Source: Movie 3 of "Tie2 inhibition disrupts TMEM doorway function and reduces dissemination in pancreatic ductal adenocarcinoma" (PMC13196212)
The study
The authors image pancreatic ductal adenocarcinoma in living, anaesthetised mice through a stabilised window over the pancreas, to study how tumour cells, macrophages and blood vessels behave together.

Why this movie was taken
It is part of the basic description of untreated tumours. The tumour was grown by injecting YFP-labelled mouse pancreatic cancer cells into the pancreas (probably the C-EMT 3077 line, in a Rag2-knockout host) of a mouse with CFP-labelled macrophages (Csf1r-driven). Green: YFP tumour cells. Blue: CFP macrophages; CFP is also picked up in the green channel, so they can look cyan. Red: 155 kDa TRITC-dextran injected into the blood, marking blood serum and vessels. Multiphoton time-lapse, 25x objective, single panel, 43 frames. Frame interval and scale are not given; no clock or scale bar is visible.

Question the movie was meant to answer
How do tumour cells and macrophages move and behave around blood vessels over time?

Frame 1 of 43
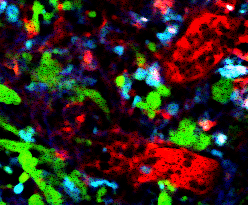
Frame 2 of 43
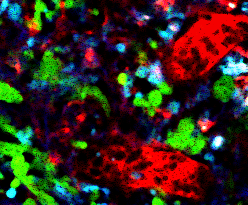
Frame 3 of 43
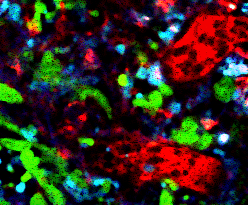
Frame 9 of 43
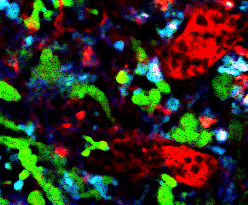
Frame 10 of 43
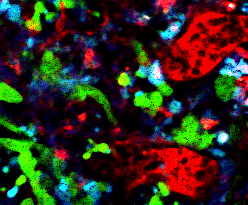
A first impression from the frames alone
CFP cells and YFP bodies share one slow route and direction while blood rearranges every frame. Seen: a CFP cell creeps to the dextran-rich end in roughly frames 1-23 and a second follows. YFP bodies later take the same direction at a broadly similar number of body widths per frame, while the blood-cell gaps are replaced each frame. Known: monocytes can crawl on endothelium. Inference: two differently labelled populations moving alike suggests a shared driver, such as a wall-guided track, flow-biased crawling, or slow drift in a near-stagnant wall layer or clot. Alternatively, the YFP bodies could be leukocytes carrying tumour YFP.

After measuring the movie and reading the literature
Macrophage-lineage and tumour cells creep together inside a vessel
In one blood vessel of one mouse pancreatic tumour, two blue macrophage-lineage cells and four green tumour-derived bodies all crept the same way at roughly 1 micrometre per minute, while the blood pattern around them changed completely between frames; what moves them was not tested.

What cannot be tested here comes first: depth, flow direction, adhesion and the identity of the dim blue cells. The cause is therefore open, and everything below comes from one vessel in one movie.

The observation itself holds. After drift correction, 6 of 6 tracked bodies in the lower vessel (2 CFP cells, 4 YFP bodies) move toward its dextran-rich end at 1.5-2.9 px/frame, while a wall CFP cell stays still at -0.02. An unselected linking of every labelled spot agrees: 9 of 9 longer tracks go forward and none backward, against fewer than one each way after shuffling frames. Those nine are not independent cells, and 13 of 102 single steps go clearly backward. The dextran pattern around the bodies keeps almost no memory between frames (0.065), and the neighbouring vessel shows no travelling labelled body.

Fig 1C matches frames 5, 13 and 26, giving about 1.7 min/frame and speeds near 1 um/min. This weakens one part of the original reasoning: after 100 seconds the blood would look different at almost any flow. It shows only that the labelled bodies are held back.

A shared driver is not shown. CFP A and YFP1 overlap in lane but not in speed interval, and they used the lane at different times. One YFP body has its own lane, and speed at a given position varies several-fold. A common direction along a tube is weak evidence.

Slow adherent crawling fits best (about 45%). The CFP speed resembles the 1.5 um/min listed for confined monocyte crawling in tumour-cell-bearing lung, but usual patrolling is faster and not directional in small vessels. A creeping stagnant layer or clot is the main rival: the vessel loses dextran and its bright front advances with the cells until about frame 18, then stops while they continue. The YFP bodies are about 8 um or less, so fragments are possible; YFP1 shows no CFP.

The paper reports the YFP half of this as intravasation (Fig 1C). I found nothing there on CFP cells moving in the lumen, the shared direction, or speed after entry. Monocyte crawling in vessels and macrophage-assisted entry are both known; what remains new is seeing both label types creep the same way in one vessel. That is a modest lead, to be settled with line scans, z-stacks and monocyte and platelet labels.

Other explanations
1. Passive creep of a near-stagnant layer, packed cells or clot, about 25%. For: dextran-bright fraction of the lower lumen falls 0.62 to 0.18 and the left part goes dark; the bright front advances about 38 to 67 px in f1-18, much the same order as the cells; one common direction in 6 of 6. Against: the front then stays mostly near 65-72 px while cells reach 109 px; body speeds differ; the pattern around them is replaced.
2. No shared driver: monocyte crawling and fresh intravasation that both simply follow the tube, about 20%. For: two possible directions only, unequal speeds, separate lane of YFP top, different times. Against: no track goes backward (9 of 9).
3. Outside the lumen, in the wall or a perivascular sleeve, about 10%. For: no z data; CFP cells are dim and partly red. Against: they are displayed within dextran; the paper also reads YFP bodies as in the bloodstream.
4. YFP bodies are leukocytes carrying tumour YFP. A CFP macrophage is disfavoured for YFP1 (blue 0), though the display clips the blue floor and only 1 of 4 was measured; an unlabelled leukocyte or a tumour fragment (about 8 um or less) is not excluded.
5. Stage drift: excluded (wall control -0.02 px/frame; shuffle control).

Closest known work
Nearest: PMC13196212 (source, opened), same event, reports YFP entry; not the CFP cells' motion or the post-entry creep.
PMC8485030 (opened, passages): monocytes crawl inside vessels, about 10 um/min in healthy lung and 1.5 um/min when confined after tumour cells; without flow direction in microvessels. Differs: lung, no tumour cells sharing the route.
PMC5742122 (opened, passages): patrolling at 9-36 um/min, with or against flow, downstream bias only in arteries. Differs: faster, less directional.
PMC5946803 (opened, passages): motile macrophages bring tumour cells to vessels, then turn sessile and aid intravasation. Same partners, but outside the vessel, in breast tumours.
Abstract openings only: PMC8674234 (slow tumour stem cells near doorways), PMC10503216 (neutrophils crawling against flow), PMC9198798 (pancreas window).
Left as new: in one vessel, 2 macrophage-lineage cells and 4 tumour-derived bodies creeping the same way in the lumen outline.

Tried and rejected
Automatic tracking of YFP1 jumped to the tumour stalk and a dark unlabelled cell track left the vessel; YFP1 was redone from a maxima list chosen by eye, then checked by unselected linking, which gives 2.12 px/frame against 2.11. Dark-hole persistence: longest run 9 frames against shuffled maximum 8 in the lower vessel, but the upper vessel is dominated by fixed structure (null up to 24), so no third, unlabelled population is claimed. The dextran front as a common plug fits only up to about frame 18. Speed by position is mixed and does not show one shared velocity profile: 40-70 px CFP A 1.88, YFP2 5.13, YFP3 4.44, YFP top 1.02 px/frame. Five literature searches bearing on intravascular tumour or monocyte migration found no direct match.

